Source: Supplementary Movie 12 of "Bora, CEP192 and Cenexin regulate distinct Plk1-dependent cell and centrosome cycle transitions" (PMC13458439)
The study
The authors deplete three proteins that help activate Plk1 (Bora, Cep192 and Cenexin), singly or together, in human hTERT-RPE1 cells, and test what each contributes to the cell cycle and the centrosome cycle.

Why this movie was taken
It belongs to a set of long time-lapse recordings, one per siRNA, used to time cell-cycle phases. Here the cells are treated with Cep192 siRNA and followed in S phase. They carry endogenously tagged mRuby-PCNA, a nuclear replication protein whose pattern marks the phase: low and diffuse in G1, punctate at active replication forks in S, brighter and more uniform in G2. The methods also list SiR-tubulin (microtubules) and SPY505-DNA. No colour key is given; red nuclear signal is probably PCNA, green probably tubulin and blue probably DNA. Single widefield panel, many cells; one image every 10 min, clock in h:min, 00:00 to 08:50. Scale bar 5 µm. Which cell was scored is not marked.

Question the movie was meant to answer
How does the nuclear PCNA signal behave over time in cells treated with Cep192 siRNA, and how long does S phase last?

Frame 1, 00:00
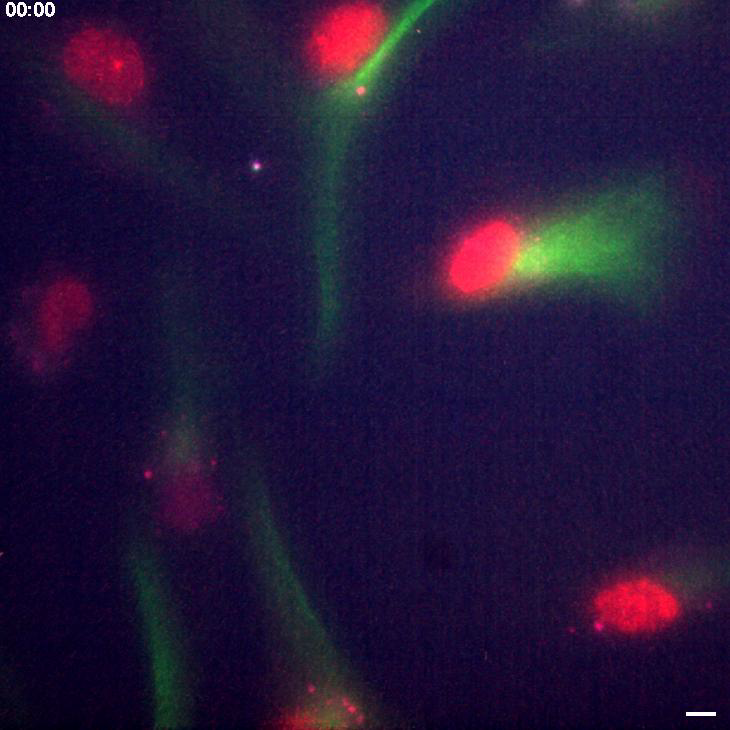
These are human RPE1 cells, in which Plk1 drives entry into mitosis and centrosome maturation. In other work on human cells, Bora is cytoplasmic and helps Aurora A activate Plk1, whose activity is first detected in the nucleus in G2 (PMC4462105), while Cep192 gathers both kinases at the centrosome. PCNA is the clamp that holds DNA polymerase on its template, so it clusters where forks are active and disperses when replication ends. The experiment asks whether cells depleted of Cep192 still pass through S phase on schedule, before Plk1 activity normally peaks.

The cells are not synchronised: nuclear PCNA ranges from faint and diffuse in two cells to very strong in others. The dim nuclei are probably in G1 or have left the cycle, although poor focus could also weaken them. The nucleus in the lower corner cell is bright and mottled, which suits S phase. The upper-left nucleus is moderately bright with one prominent spot, possibly a replication focus. The upper-central nucleus, at the edge of view, is bright but too blurred to stage. The central cell's nucleus is intense and nearly even, suggesting G2, but nearly half of it is saturated, so foci could be hidden and S phase remains possible. Its microtubules fan out from beside the nucleus, as expected of an interphase array organised near the centrosome. No cell is rounded or has a spindle, and one frame cannot show how effective the depletion is.

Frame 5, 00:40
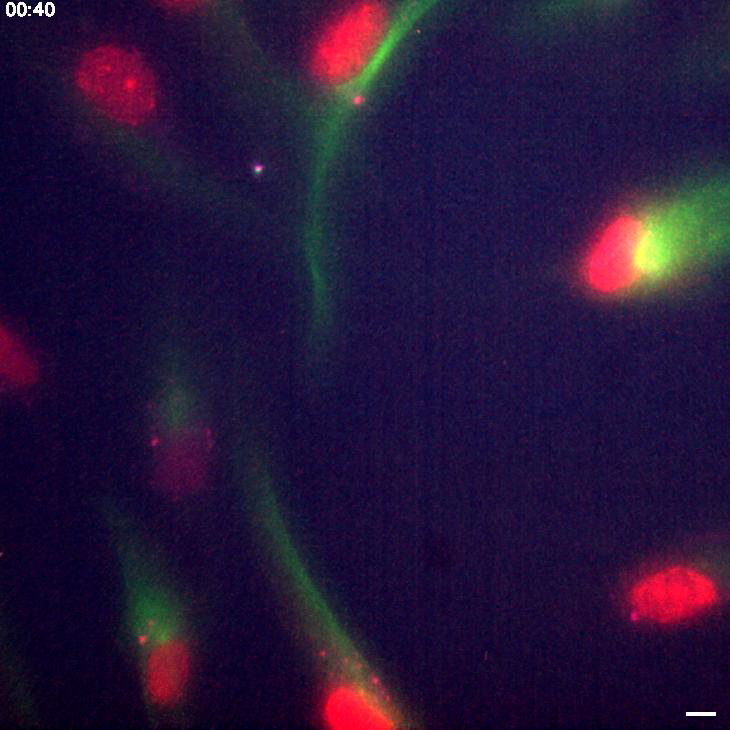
The cells spend these 40 minutes migrating and continuing interphase; none rounds up or builds a spindle. The central cell crawls about 20 µm, moving fastest in the last ten minutes, with its microtubule array ahead of the nucleus. Its broad front narrows, and the tubulin signal becomes densest against the nucleus, which shortens along the direction of travel. The nucleus is probably being pulled or pushed forward by actomyosin and microtubule motors as the rear retracts, but neither force is labelled. Polarised migration therefore persists under Cep192 siRNA. In other cells, the Golgi can also nucleate interphase microtubules, so this does not measure the depletion.

PCNA shows no clear phase change. The upper-left nucleus keeps its prominent spot and fine grain, which supports S phase, although one lasting spot could also be a repair site. The lower corner nucleus stays mottled, consistent with ongoing replication. The migrating cell's nucleus remains too intense to separate S from G2.

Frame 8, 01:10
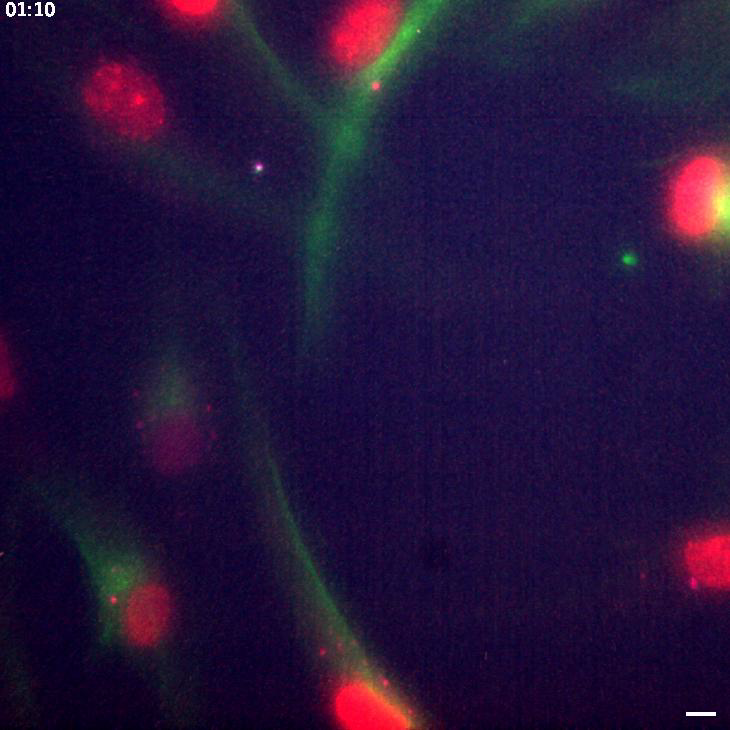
The likeliest replicating nuclei are the mottled one in the lower corner and perhaps the upper-central one, whose PCNA looks uneven although it is only partly in view. The upper-left nucleus is less certain. Besides its bright spot it shows several weaker ones, but the clearest of these was already in the same place at 00:20. In HeLa cells, individual foci fade where they are while new ones arise elsewhere as S phase advances (PMC3447815), so spots that stay put for nearly an hour do not yet show progress through S.

Migration continues under Cep192 siRNA. The fast cell's nucleus travels about 16 µm and swings more nearly crosswise to its path, still behind its dense microtubules, probably as forces on it shift. The lower-left cell's nucleus advances about 10 µm behind its own tubulin-rich front. The mottled nucleus in the lower corner is also leaving view, so its S phase may not be timeable here. No cell rounds up or forms a spindle.

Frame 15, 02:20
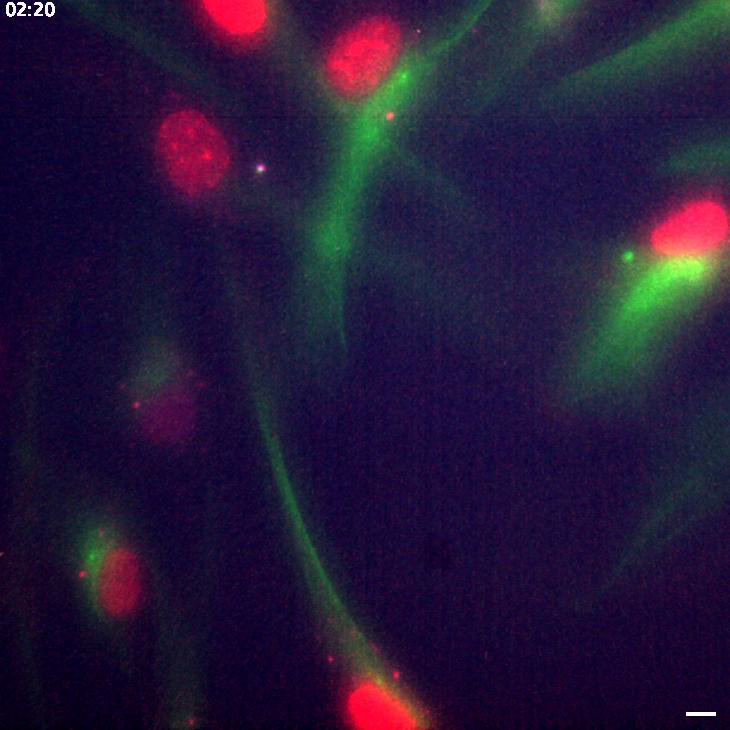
The fast-moving cell repolarises. A new tubulin-rich protrusion appears beside its nucleus at 01:20, while the nucleus is still drifting out of view, and widens through 02:00. The nucleus then turns and comes back into view behind it. Protrusion thus precedes nuclear return by roughly 30 to 40 minutes, suggesting that a new front forms first and the nucleus is then drawn toward it. By 02:20 the densest microtubules lie against the side of the nucleus facing that front, so the centrosome or Golgi has probably reoriented too, though neither is labelled. Cep192 siRNA has not abolished this remodelling. A separate tubulin-positive spot trails this cell, its distance from the nucleus shrinking from about 16 to 11 µm.

The upper-left cell migrates about 14 µm, and as its nucleus turns it carries the same three main PCNA spots round with it. Active forks should turn over, so an arrangement held for about two hours weakens the case for S phase and allows stable repair sites or other PCNA accumulations. The upper-central nucleus, now fully in view, looks mottled and is more probably replicating. The palest nucleus remains dim, still suiting G1 or exit from the cycle. The lower-right mottled nucleus has left view, so its S phase cannot be timed. No cell enters mitosis.

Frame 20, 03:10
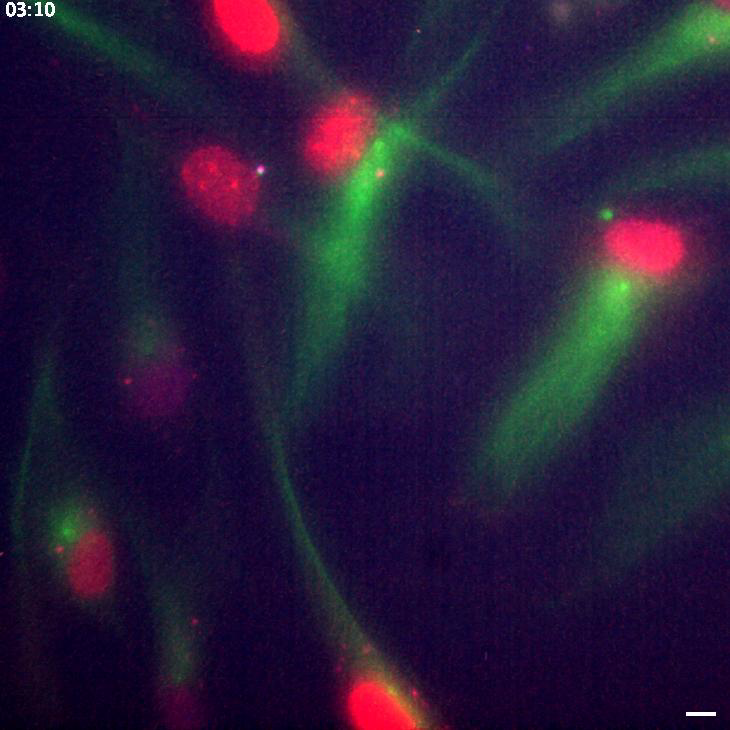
The fast cell continues along its new axis, stretching as it goes: its microtubule-rich front advances steadily by about 20 µm while its nucleus follows only about 8 µm. Protrusion is therefore outrunning nuclear transport, as the earlier front-first order suggested. A compact tubulin spot now stands out between nucleus and front, perhaps the centrosome. The upper-central cell keeps a similar spot beside its nucleus, which moves about 13 µm toward its tubulin-rich front. The thin process that crosses behind it runs on to the strongly labelled cell at the top, so it probably belongs to that neighbour, extending over or under the upper-central cell. If the compact spots are centrosomes, focused interphase arrays persist under Cep192 siRNA; this does not test mitotic centrosome maturation.

The upper-central nucleus holds about the same total PCNA signal but becomes slightly more coarsely mottled, probably from continuing replication, although its blurred edge means focus could contribute. The upper-left nucleus keeps its spots in the arrangement seen since about 00:20, so they do not show replication advancing. The fast cell's strong, nearly even signal still cannot separate S from G2. The palest nucleus stays dim, and no cell enters mitosis.

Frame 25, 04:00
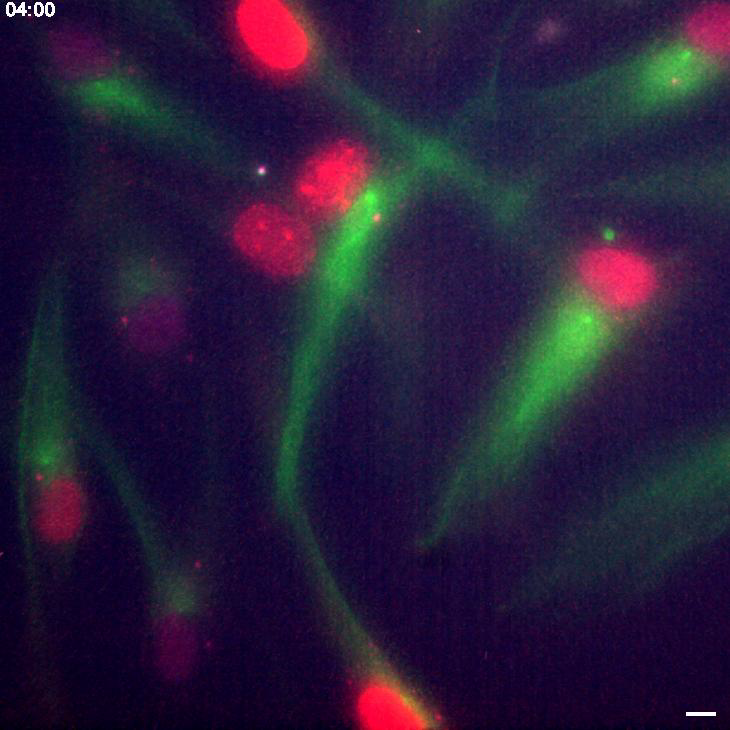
Replication probably continues in the upper-central nucleus. As it comes into sharper view, its PCNA resolves into coarse bright patches, making S phase likelier than the earlier blurred view allowed. The upper-left nucleus still carries the same few spots, two of them prominent, in the same arrangement for more than three hours. Foci on active forks would be expected to change in that time, so stable repair sites, stalled replication or another fixed PCNA accumulation now look likelier than normal S phase.

The upper-left cell travels about 13 µm, bringing its nucleus against the upper-central one. The upper-central cell narrows and lengthens its front until it meets the process of the bottom cell, perhaps using its neighbour as a guide. The fast cell's broad front turns ragged and then tapers between 03:50 and 04:00, suggesting that its sides retract while the tip persists. In both cells, the compact tubulin spot travels about 8 µm with the nucleus, strengthening the centrosome reading. The fast cell's PCNA remains ambiguous, and no cell enters mitosis.

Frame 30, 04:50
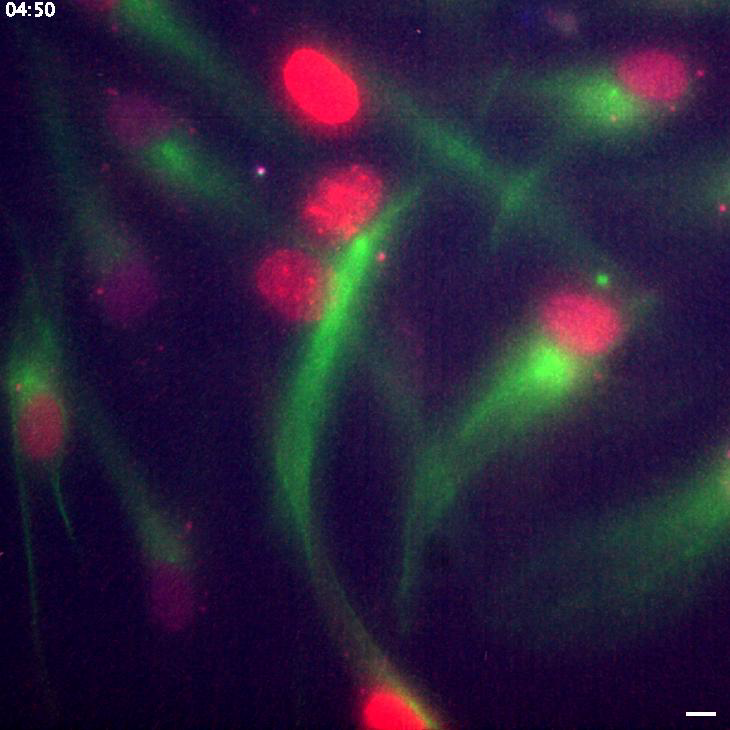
The upper-central nucleus is still replicating: its PCNA remains in coarse patches. The adjoining upper-left nucleus keeps its few spots without new ones replacing them, so its cell-cycle phase stays uncertain. The strongly labelled nucleus at the top enters fully and looks intense and even, suggesting G2, though saturation could hide foci.

The fast cell steers again: its front bends beside a neighbour's thin process and sends out a new tapered tip, as the nucleus follows about 10 µm. Tubulin concentrates just ahead of the nucleus, perhaps as the array gathers around the centrosome. Its PCNA remains ambiguous. The upper-central cell's trailing process shrinks to a point while its tubulin spot moves about 8 µm, roughly twice as far as its nucleus, so this spot now leads rather than simply accompanies it. The lower-left cell's nucleus advances about 14 µm, leaving one long trailing strand, probably a retraction fibre. A second, shorter tubulin spike appears behind its nucleus at 04:40 and is longer by 04:50, so it may be newly growing. No cell enters mitosis.

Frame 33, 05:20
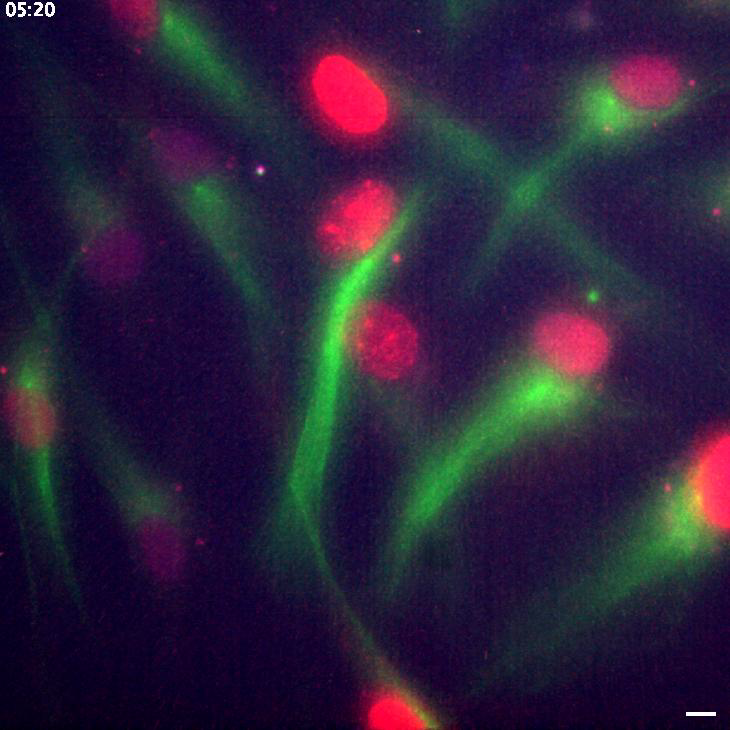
The upper-left cell pushes its nucleus across its neighbour's slender body, either over or under it. The nucleus travels about 19 µm, more than half of that between 05:00 and 05:10, when it lies on both sides of the narrow tubulin-rich body. It probably deforms in passing, though overlap blurs its outline. The same three main PCNA spots reappear afterwards in their old arrangement, so they are fixed within the nucleus and survive its passage; this fits stable sites better than forks moving on through S phase. The upper-central nucleus keeps a few foci beside a broader bright region, too little change to call replication finished.

That neighbour now spreads a faint lateral protrusion where its process bends. The fast cell's nucleus slows to about 4 µm. Its PCNA now looks smooth and is no longer saturated, arguing against mid or late S, although blur could hide fine early foci.

The spike behind the lower-left cell's nucleus thickens with tubulin and lengthens by roughly 15 µm, so it is a growing process at the pole opposite the old front. No cell enters mitosis.

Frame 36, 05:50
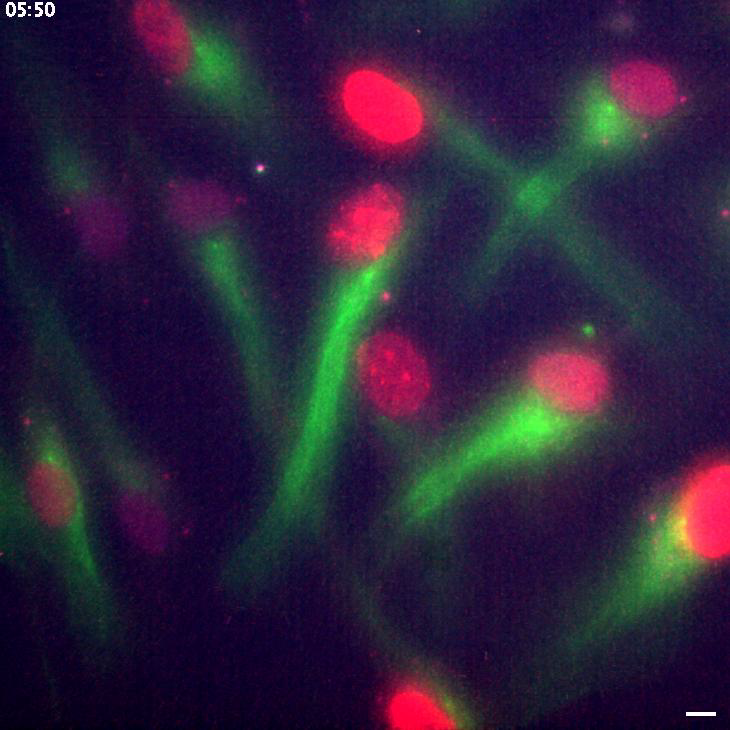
The upper-left cell clears its neighbour's body: its nucleus advances about 6 µm, and without the overlap its PCNA spots are distinct again. They keep the same arrangement on an otherwise dim, even nucleus. Late S phase would also show a few foci, but those should change as domains finish, so these spots do not time S phase. The upper-central nucleus keeps its coarse patches, so it is probably replicating.

The upper-central cell commits to a new direction. Its lateral protrusion becomes the main tubulin-rich front, while its opposite process fades and the link to the bottom cell is lost, probably because adhesion there weakens. The body straightens, as if relieved of a sideways pull. The fast cell shortens by about 11 µm as its slender tip withdraws about 8 µm, mostly after 05:30, while its smooth-PCNA nucleus still moves forward.

The lower-left cell reverses: its nucleus moves about 13 µm back toward the growing process, which now looks like a new front. Its tubulin spot trails the nucleus. No cell enters mitosis.

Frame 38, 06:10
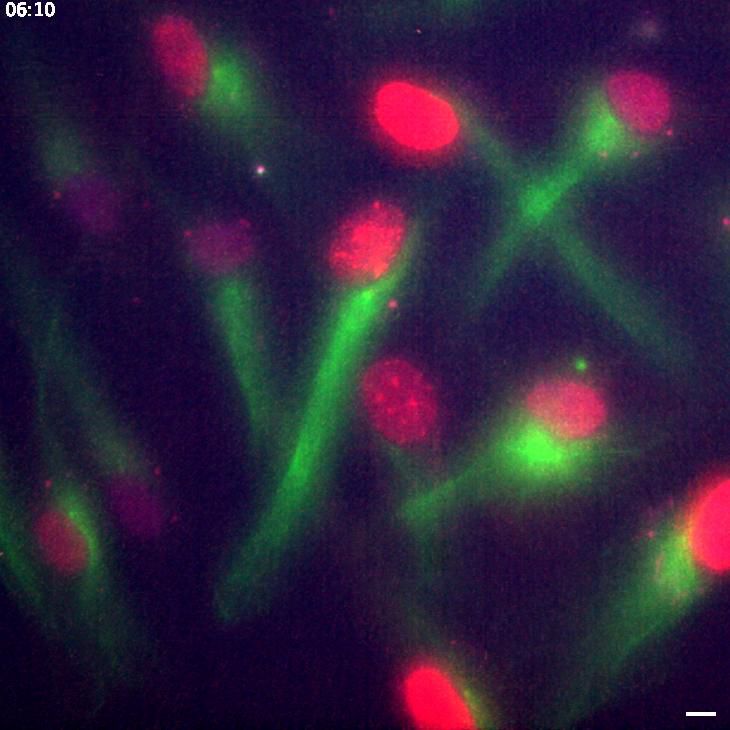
The fast cell gives up its front: over 20 minutes its microtubules gather into a dense mass against the nucleus, while the broad front thins to a narrow process whose tip stays in place. The tip probably remains attached while the cell body contracts, and a new faint side process suggests repolarisation rather than simple retraction. Rounding before mitosis is another possibility, because smooth PCNA would allow G2, but the nucleus is unchanged and no spindle has formed.

The upper-left nucleus moves about 5 µm and still carries the same small PCNA spots, now in one arrangement for nearly six hours, which leaves its phase unresolved. The upper-central nucleus keeps its coarse patches, consistent with continuing replication, as its front advances about 6 µm.

The lower-left cell's nucleus advances about 8 µm further, and the narrow process ahead of it spreads into a diffuse fan, supporting the reading that this is its new front. No cell enters mitosis.

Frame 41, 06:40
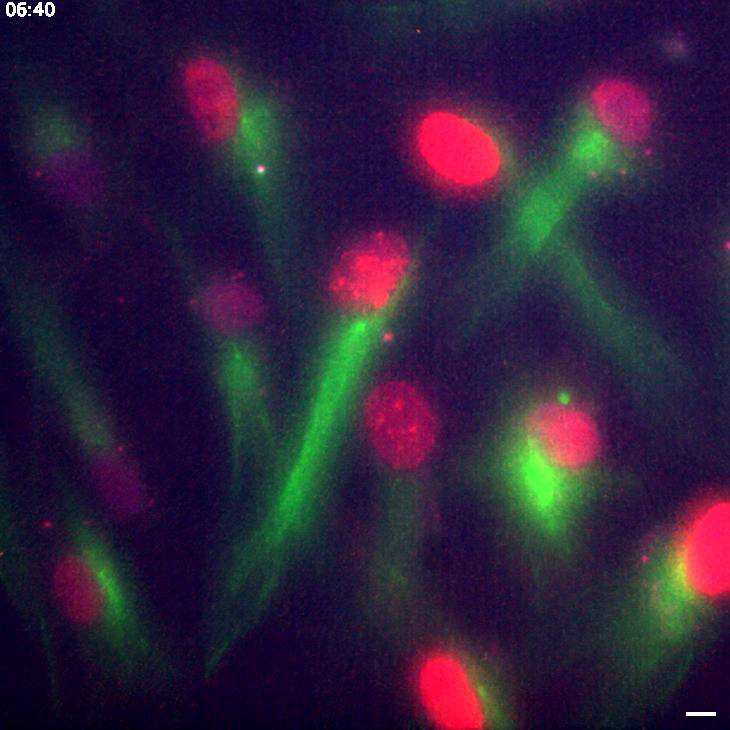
The fast cell finally releases its old front and begins to repolarise. Its narrow process thins by 06:20 and is gone by 06:30, then the microtubule mass against the nucleus stretches into a short wedge pointing a new way by 06:40. Detachment of the anchored tip would explain this, and renewed elongation with no spindle weakens the mitotic-rounding alternative. Its PCNA stays smooth, still allowing G2.

The upper-left nucleus keeps its fixed PCNA spots, with no sign of new foci. The upper-central nucleus still shows coarse bright patches, while the nucleoplasm between them darkens slightly, suggesting that it is replicating with clamps concentrated at fewer sites. That cell's blunt front narrows by 06:30 before its pointed tip advances about 8 µm in the last ten minutes, while nucleus and tubulin spot follow.

The lower-left cell's dense microtubules now run alongside and ahead of its advancing nucleus rather than trailing it, so its array is probably catching up with its new polarity. No cell enters mitosis.

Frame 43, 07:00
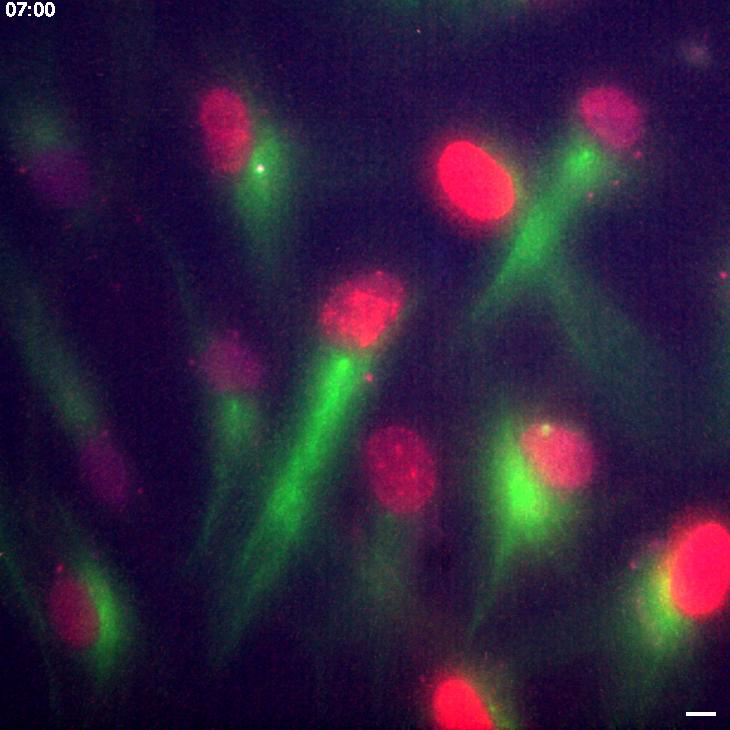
The fast cell now establishes a new axis. By 06:50 the wedge of microtubules sends out more than one faint spike, and by 07:00 one has become a slender process roughly 15 µm long, while the dense array stays against the nucleus. Probably several protrusions were tested and one gained stable adhesion and microtubules. The nucleus advances only about 3 µm, so protrusion again comes first. This cell remains in interphase, with smooth PCNA and no sign of rounding.

The upper-left cell's nucleus moves about 7 µm and its weaker PCNA spots look fainter, though the same three remain in place. A small focal shift could explain this, and nothing yet shows replication ending. The upper-central nucleus keeps coarse patches, so it is probably still replicating as it advances about 6 µm.

The lower-left cell's fan withdraws and its microtubules bow around the nucleus, which slows to about 3 µm, so the fan was not a lasting front. No cell enters mitosis.

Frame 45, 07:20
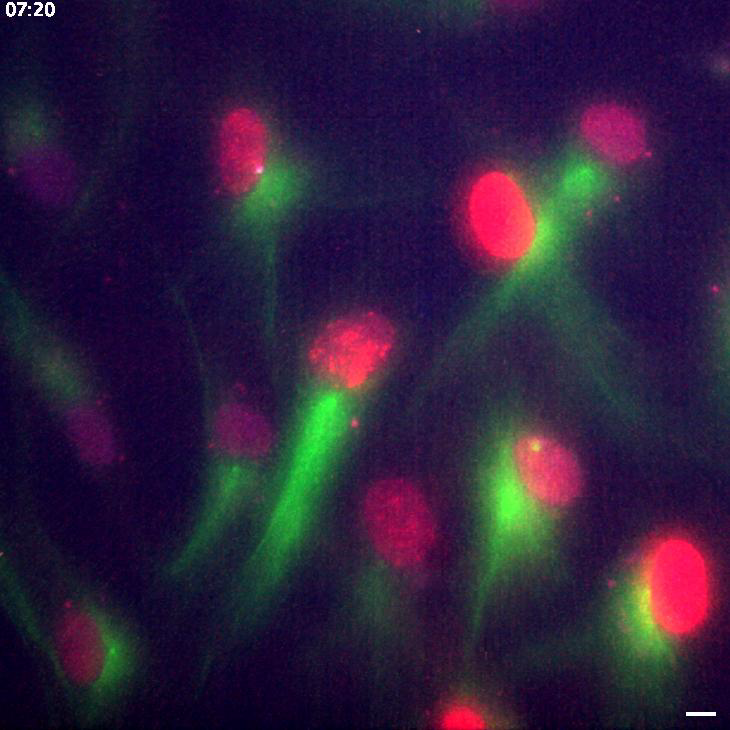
The upper-central nucleus carries the clearest replication signal: its coarse PCNA patches stay crisp, and it advances about 7 µm. The former upper-left nucleus, now farther along in the field, moves about 9 µm and its PCNA spots soften at 07:10. Its outline blurs at the same moment and two of the spots can still be made out in their old places at 07:20, so this nucleus has probably drifted out of focus rather than finished replicating. It does not brighten as expected in G2.

The fast cell keeps its new slender process, which thickens at its base with tubulin, while its smooth-PCNA nucleus follows about 3 µm. The intense nucleus at the top turns and moves about 7 µm against a dense microtubule mass, from which a process lengthens, though overlap with its neighbour obscures ownership. No cell enters mitosis.

